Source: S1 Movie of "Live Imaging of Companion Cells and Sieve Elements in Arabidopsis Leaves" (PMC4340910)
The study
The authors peel away the lower (abaxial) cell layers of Arabidopsis leaves with a razor blade so that living phloem cells can be imaged in the veins, using dyes and fluorescently tagged proteins.

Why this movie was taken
It is a control for the preparation, testing phloem function in a cut, peeled leaf. A small patch (about 25 mm²) near the leaf margin is peeled and 5 µl of CFDA (60 µg/ml) is put on it. CFDA enters cells and is cleaved by esterases to carboxyfluorescein, a fluorescent form that does not cross membranes and is used as a phloem tracer; it should be the green signal. The caption calls the bright area the treated area. Single view, fluorescence stereomicroscope, GFP filter. The methods give one image every 1.5 s for 3 min; the movie has 70 frames, with no clock or scale bar seen in the frames supplied. The plant line is not stated for this assay; it is unclear whether a second peeled area is in view.

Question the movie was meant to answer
After the tracer is applied to a peeled patch of a detached leaf, does fluorescence change outside that patch, and if so where and how fast?

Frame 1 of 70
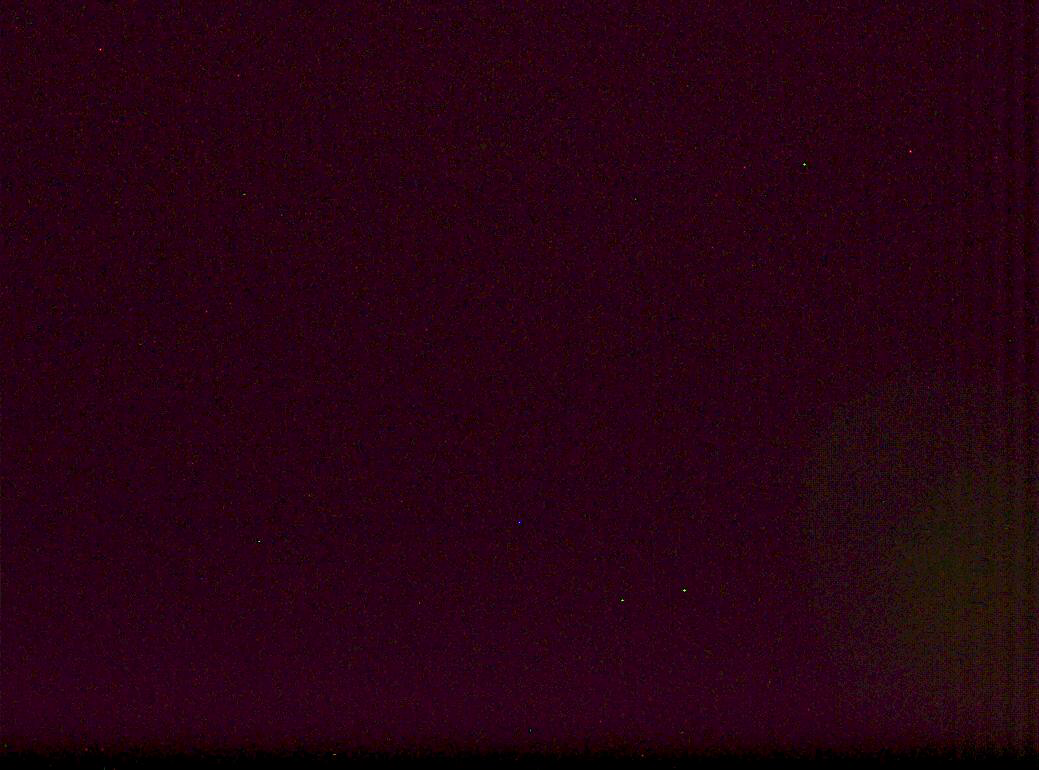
The system is the sugar-export pathway of a detached Arabidopsis leaf. In such leaves, mesophyll makes sucrose, and companion cells take it up from the cell-wall space and pass it through plasmodesmata into sieve elements. Water follows osmotically, and the resulting pressure pushes sap through the sieve plates from minor veins toward the midrib and petiole. Wounding can stop this flow: in Arabidopsis, P-protein filaments seal injured sieve tubes quickly and callose follows [PMC3700381]. Peeling and cutting could therefore disable the phloem being studied.

CFDA tests that. Living cells at the peeled patch should take it up, cleave it and trap carboxyfluorescein, which can then travel from cell to cell and, if sieve tubes still conduct, along veins. Rapid, vein-confined signal beyond the patch would suggest phloem flow; a broad halo would fit scattered light, diffusion or dye creeping over the surface or through cell walls.

At this moment no transport can be read. A dim, rounded area with a definite border is just detectable at one side of the field, with a stronger glow inside it but no clear vein or cell. It is probably the treated patch holding its first carboxyfluorescein, although weak tissue autofluorescence could contribute. The rest of the leaf is dark, so this frame is the baseline.

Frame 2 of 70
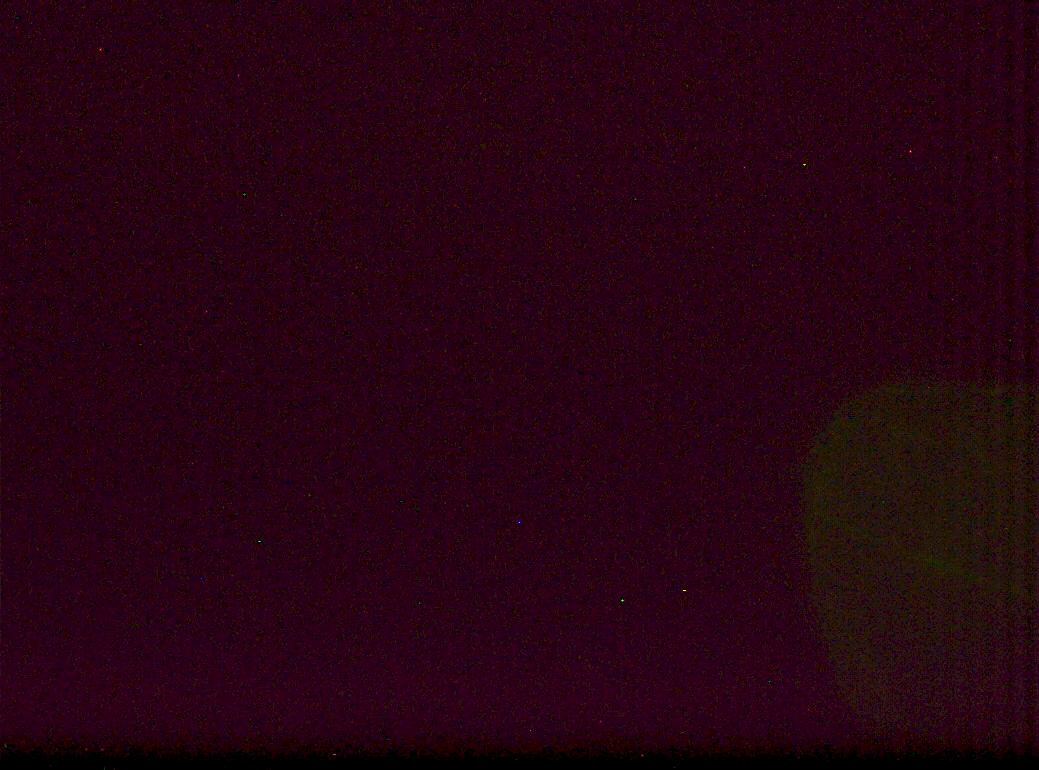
The treated patch becomes readable, but the phloem has not demonstrably moved anything yet. The rounded area now has a sharp border and is crossed by a narrow, brighter streak, most simply a vein. Because the caption calls the bright area the treated area, this shape is most likely the peeled patch bathed in CFDA, with unpeeled leaf lying dark around it; the edge of the leaf itself is an alternative until something is seen to cross the border.

The change is uneven: part of the patch roughly doubles in signal within about 1.5 s, while the middle and the far side stay as they were. In that time small dyes typically diffuse only tens of micrometres, and sap in sieve tubes usually moves hundreds of micrometres at most. Weak signal already present and poorly resolved in the first image is therefore likelier than tracer spreading. The streak could hold carboxyfluorescein made by vein cells, but a vein can also stand out by its own fluorescence or scattering. Signal advancing along it would be the useful evidence.

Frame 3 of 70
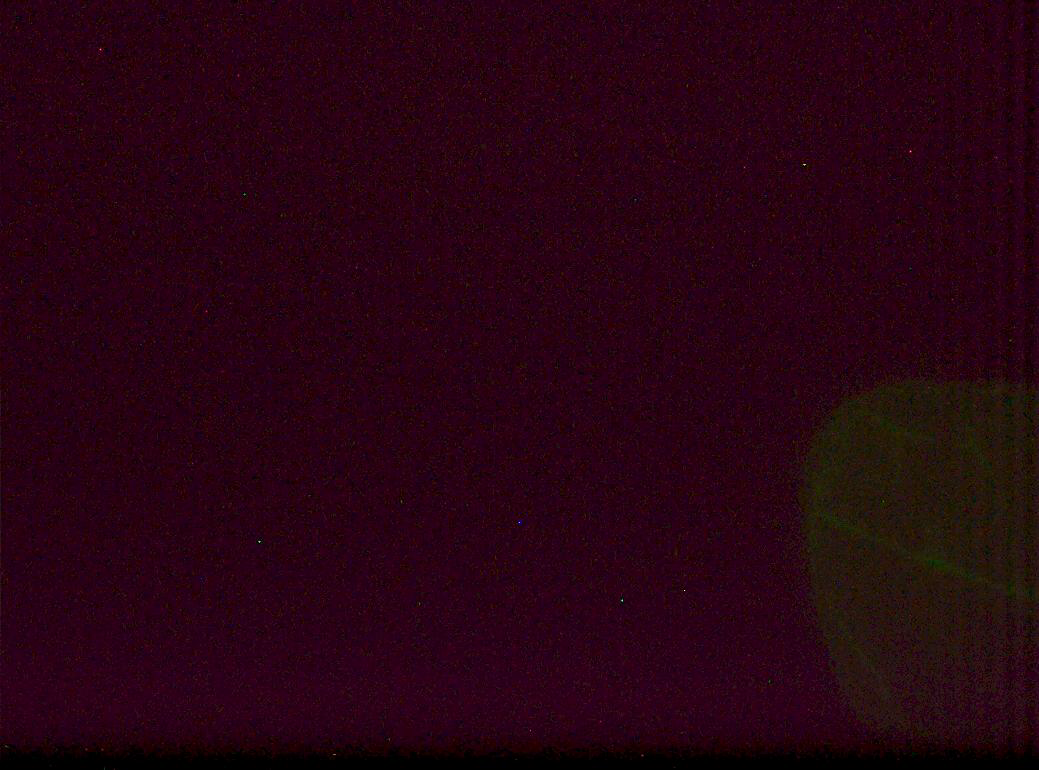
The vein network of the treated patch is emerging, and it now stands out more than the tissue between the veins. The main vein runs unbroken to the patch border, and fainter lateral veins appear on both sides of it.

The vein signal rises by about a quarter and the lamina by about a fifth in one interval, while tissue outside the patch stays dark. A rise inside the patch alone is what esterases releasing carboxyfluorescein would produce; fixed autofluorescence would not brighten. The larger gain in veins may mean that vein cells take up or cleave CFDA faster, or that their small, dense cells hold more dye.

This is not yet evidence of flow. Separate veins brighten together, with no advancing front, and the brightest stretch of the main vein is where it already was. Filling several millimetres of vein in about 1.5 s would far exceed usual phloem speeds, so tracer produced in place is likelier than tracer carried in. No signal lies beyond the border, so direction cannot be assigned.

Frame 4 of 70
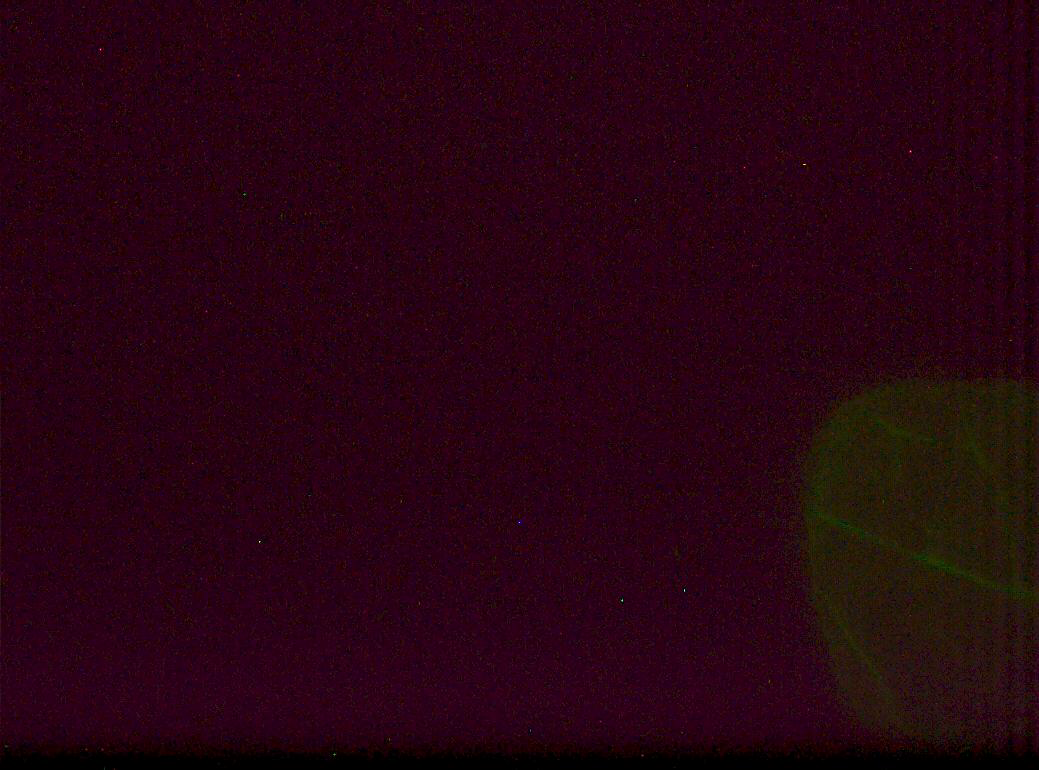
Carboxyfluorescein probably keeps building up in place across the treated patch, fastest in the veins. The main vein is continuous and brighter from the patch border inward, and lateral veins on both sides stand out along stretches already faintly visible. The lamina rises too, by about 15% against nearly a quarter for the veins. No vein shows a tip moving into unlabelled tissue.

Separate veins brightening together within about 1.5 s, with no order from one end to the other, fits local release of the dye by esterases under the CFDA drop better than delivery from a distant source. If that is right, veins and lamina should both continue to brighten, and export would first show as a line emerging beyond the patch border.

The signal is not confined to veins inside the patch, as expected where all exposed cells meet the dye. It cannot yet distinguish phloem from other vein cells.

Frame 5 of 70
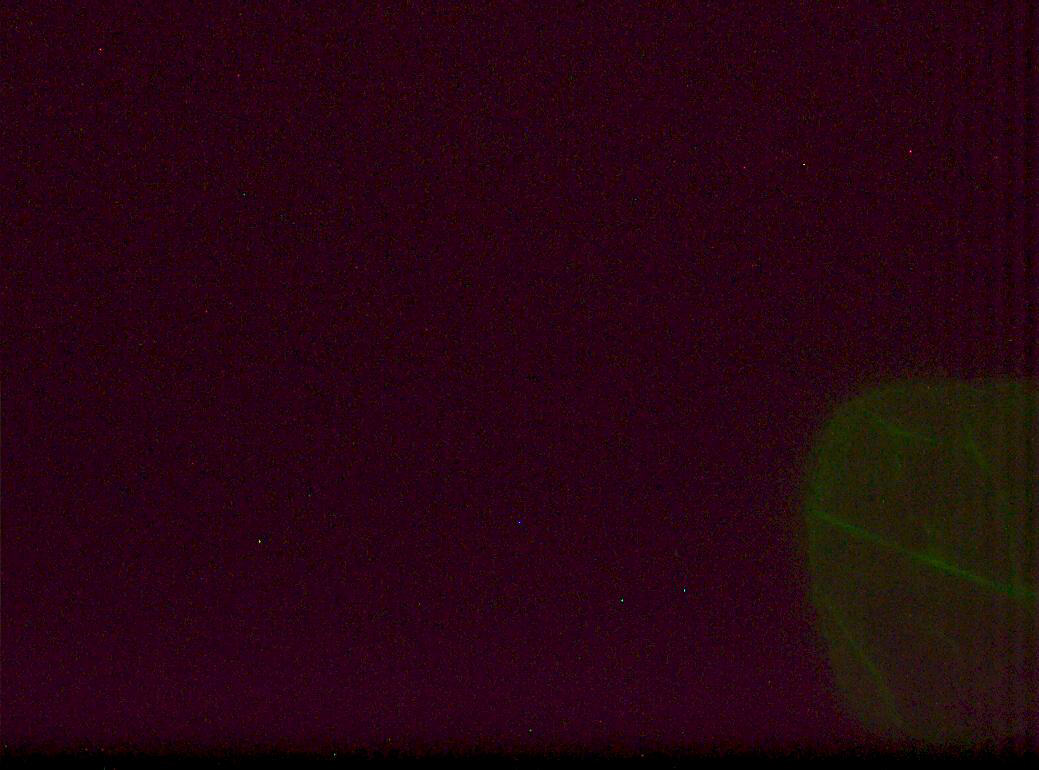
The treated patch goes on releasing carboxyfluorescein but still shows no front. Veins and lamina each gain about 12% in this interval, so the veins no longer pull ahead proportionally although their absolute contrast still grows. The main vein is more even along its length, most clearly in the once patchy stretch toward the patch border, and a short side branch becomes traceable near one lateral vein.

This matches my expectation that both tissues keep brightening if cells throughout the patch are cleaving CFDA. The newly clear branch is not evidence of fresh filling, because it brightens along with everything around it. The main vein's brightest stretch has stayed put, so it is not a travelling pulse of dye; a vein junction or thicker tissue there is possible. Nothing is visible outside the patch, so export and its direction remain unknown.

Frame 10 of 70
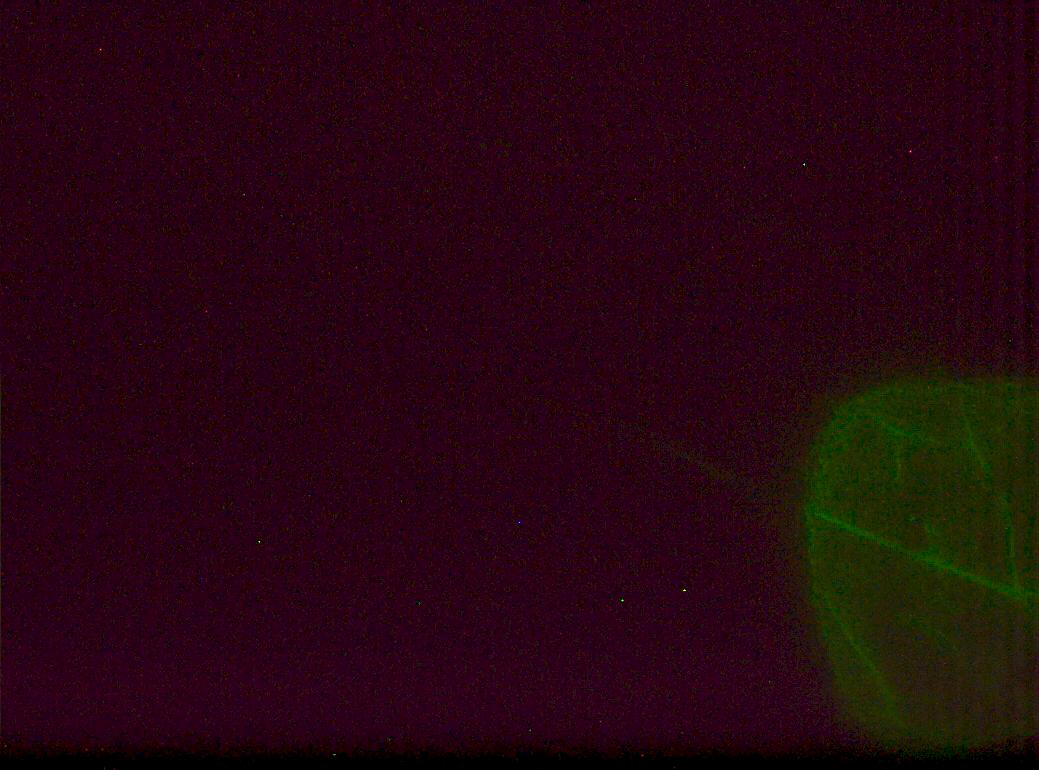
Carboxyfluorescein now appears to be leaving the treated patch along a vein, the first sign here of phloem export. A faint line emerges beyond the border at about frame 7 and lengthens away from it through this frame, roughly continuing the main vein. A vein crossing the border confirms that the bright shape is the peeled, dye-treated area and not the end of the blade.

Inside it, veins and lamina have each brightened by nearly half since frame 5, while surrounding tissue stays dark. Living cells are probably still taking up and cleaving CFDA, supplying tracer to the sieve tubes.

If the patch is about 5 mm tall, the line covers some 2 mm within several seconds, far beyond diffusion and toward the upper end of phloem speeds. That is uncertain, because a vein already filled could seem to lengthen as its dim signal clears the noise. Dye creeping along the vein surface or xylem movement also remains possible. The even halo around the patch could be scattered light, and the petiole's direction is unknown.

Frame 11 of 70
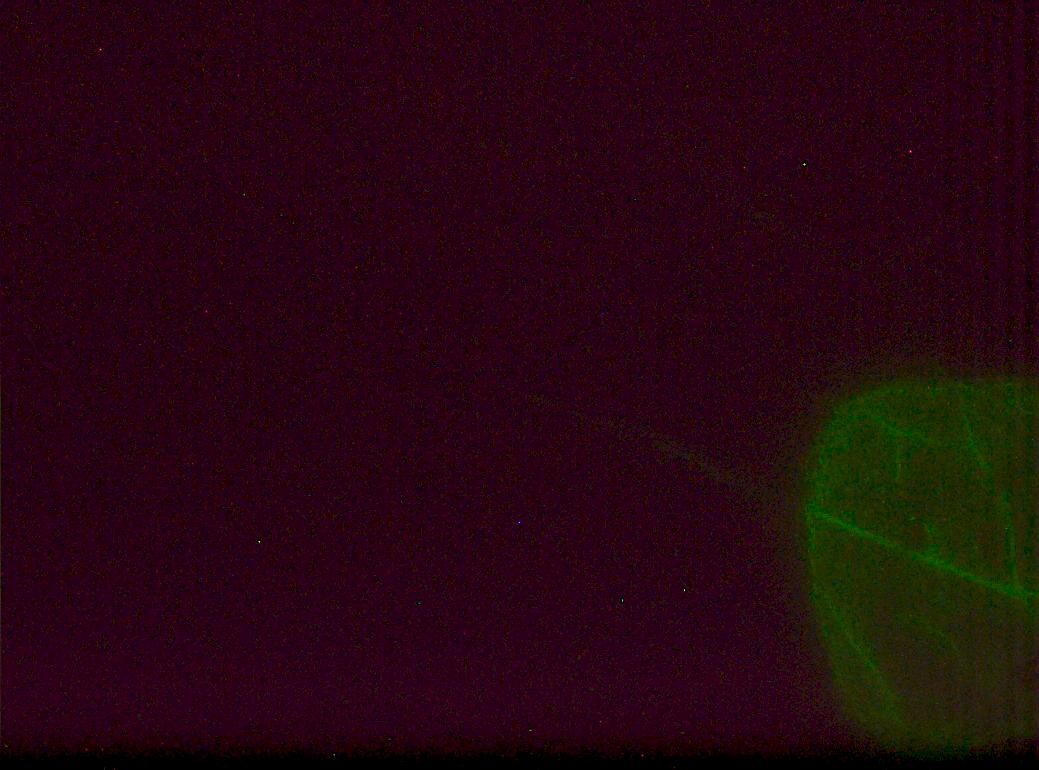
Carboxyfluorescein now traces the vein farther from the treated patch, strengthening the case for export through the phloem, although the speed is hard to accept at face value. The visible end lies up to a quarter of a patch height farther out than in the previous frame. If the patch is about 5 mm tall, that is more than 1 mm in about 1.5 s, above usual phloem speeds. Much of this gain is therefore probably dim tracer, already in the vein, crossing the detection limit.

A second exit route is also appearing. A short, very faint streak lies in unpeeled tissue off another side of the patch, about half a patch height from its border and well away from the first vein. It is probably another vein receiving tracer, though its link to the patch is not visible.

The signal in the first vein fades with distance, as expected if sieve tubes carry an increasing tracer concentration from the patch. The vein looks dimmer and more diffuse outside, probably because the unpeeled cell layers scatter and absorb its light. Within the patch, veins and lamina rise only about 5%, so a general brightening does not readily explain the extension. Tissue beside the outgoing vein stays dark, arguing against broad surface spread, but xylem movement or dye creeping along the vein remains possible.

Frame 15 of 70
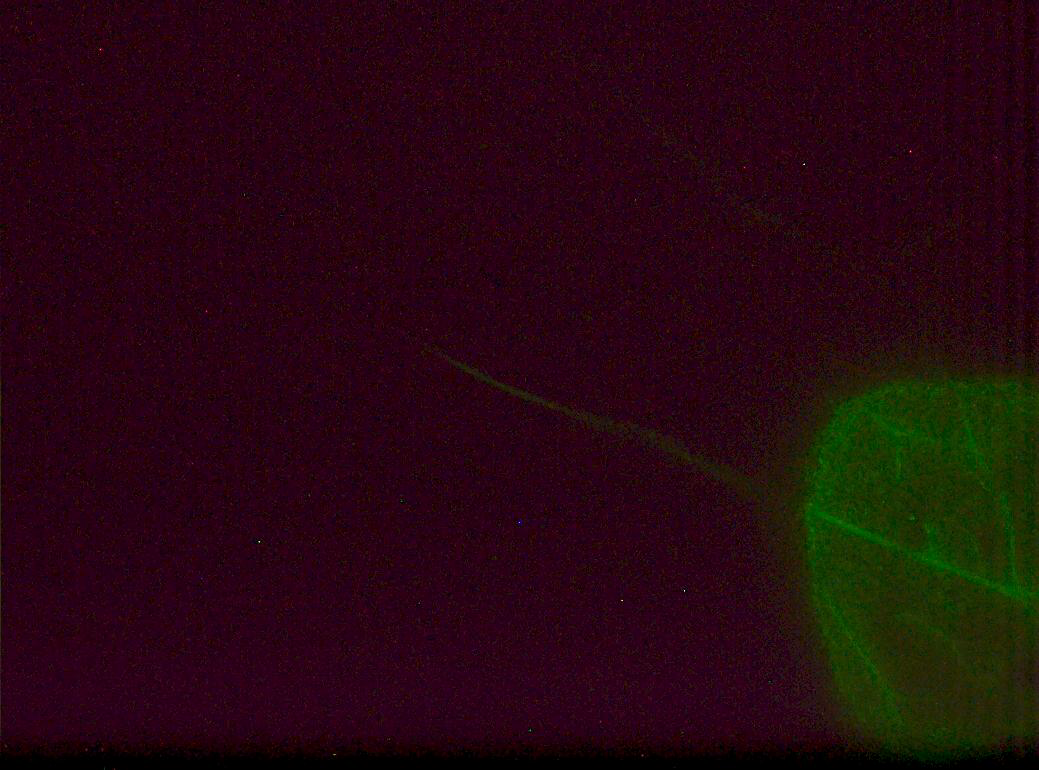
Carboxyfluorescein keeps moving outward in the vein, now at a more believable pace. Over about 6 s by the methods' timing, the visible end advances steadily by at least a third of a patch height in total. That is about 0.3 mm/s if the patch is 5 mm tall: far beyond diffusion and of the same order as phloem, though roughly twice the front speed measured in Arabidopsis shoots with labelled carbon (128 µm/s) [PMC13154432]. The large jump before was thus probably dim tracer crossing the detection limit, which may still inflate this estimate.

The vein does not simply fade with distance, as I said earlier: its far stretch is now sharper and brighter than the part nearest the patch. A change in vein depth or focus is the likeliest reason, though a concentrated leading pulse is possible. Such narrow confinement argues against dye creeping through the lamina, but not against xylem.

The second vein also lengthens away from the patch over these frames, from a short streak to a line of more than half a patch height. Two separate veins filling outward at similar times point to export from the patch as a whole. A faint curved segment lies near this vein's patch-side end.

The patch itself brightens by about a fifth and without any front, so the veins' advance is more than a general rise.

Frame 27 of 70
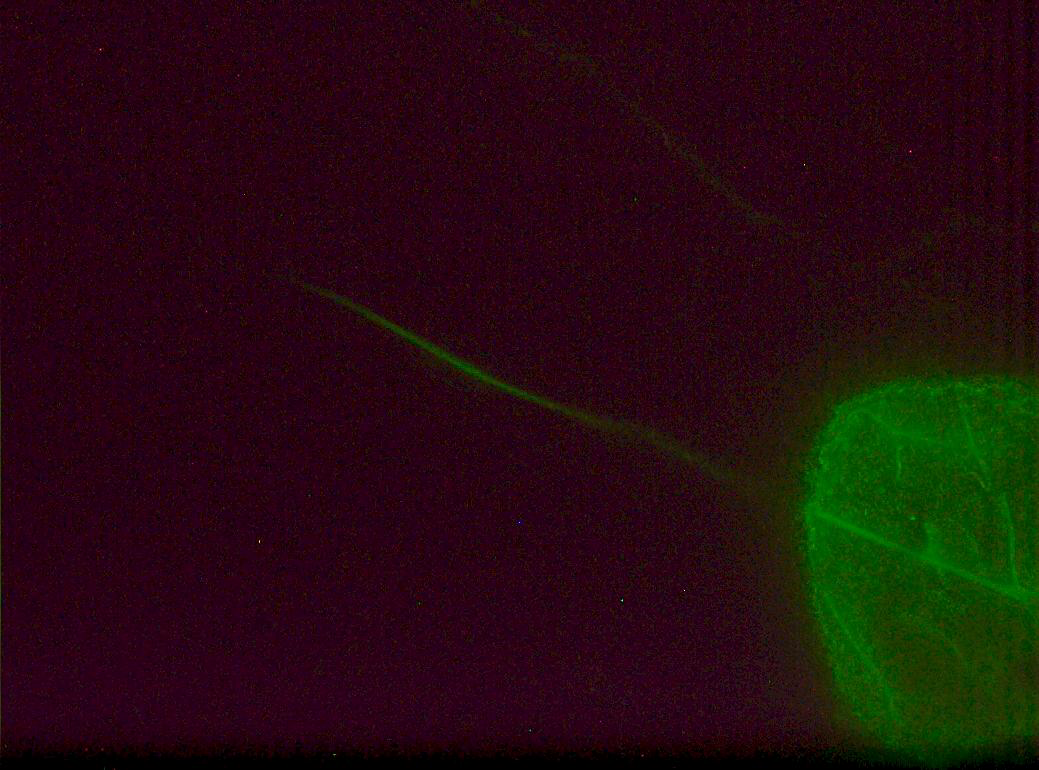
Carboxyfluorescein delivery continues through two routes, although the first vein's visible front has nearly stalled. It gained about two fifths of a patch height, nearly all by frame 23, and then barely moved for about 6 s. Yet the vein behind it kept brightening over the interval, so tracer is probably still arriving. The sieve tubes may be slowing, or the vein may dip deeper beyond this point and hide the true front. The bright stretch stays roughly in place and the part next to the patch stays dim, which favours vein depth or focus over the leading pulse I considered earlier.

The second vein now shows a faint line running out of view, about half a patch height longer. Both veins fill away from the patch in broadly similar directions, as export toward the leaf base would predict, though the petiole is unseen and xylem remains possible. The curved segment near this vein has also lengthened, away from the vein and past the patch, and hints at a link through minor veins.

The patch's lamina brightens by nearly half while its veins add little further contrast, probably as esterases keep releasing tracer in exposed cells while vein tracer is carried off about as fast as it enters.

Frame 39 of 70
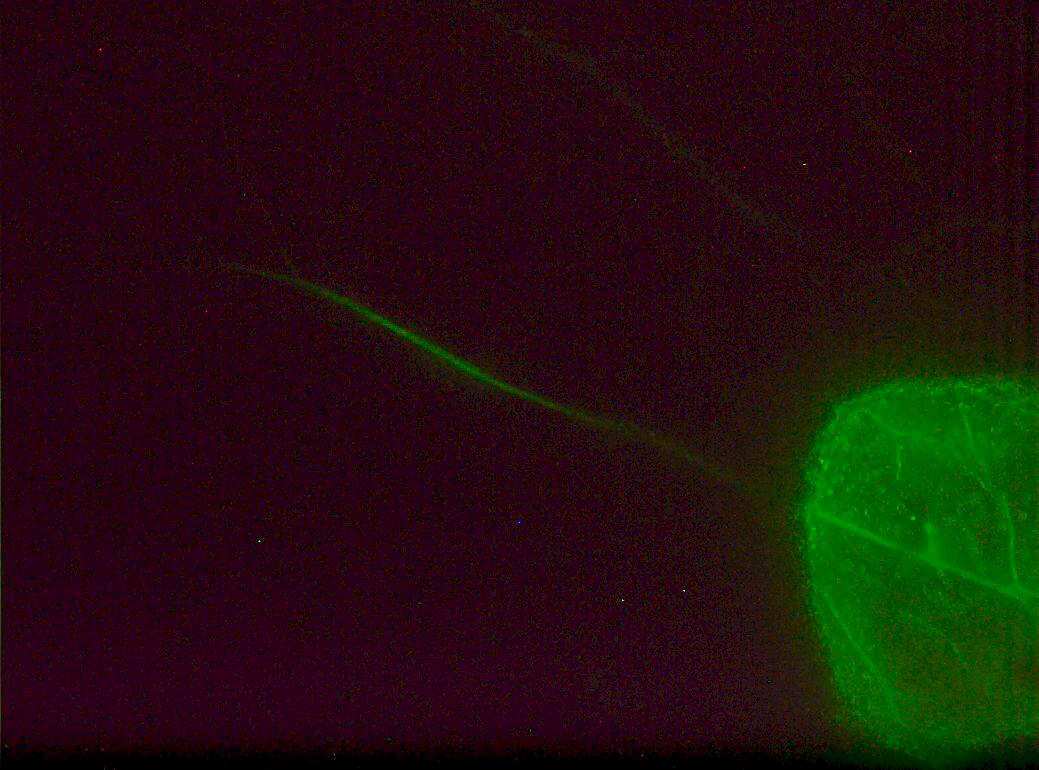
Carboxyfluorescein is still moving out of the patch, but the first vein's bright end has slowed. It gains about a sixth of a patch height over 12 frames, mostly by frame 35, roughly 0.05 mm/s if the patch is 5 mm tall and frames are 1.5 s apart. Beyond this end, a much dimmer continuation is just becoming traceable toward the edge of view. The slowing is therefore probably apparent: the vein turns dim there, perhaps because it runs deeper, and tracer ahead of the bright end is near the detection limit. Falling pressure or partial plugging in wounded sieve tubes could still contribute. A faint branch now meets the vein near its far end, possibly a tributary or tracer entering a side vein.

The second vein can now be followed back toward the patch until it is lost in the glare near the border, which makes the patch its likely source. The faint segments form a more continuous line curving from this vein to the edge of view, and a short branch runs outward from that line. Tracer is thus spreading through connected veins.

Inside the patch, lamina and small cell-like spots near the margin brighten unevenly, probably because some living cells cleave and retain more tracer than others.

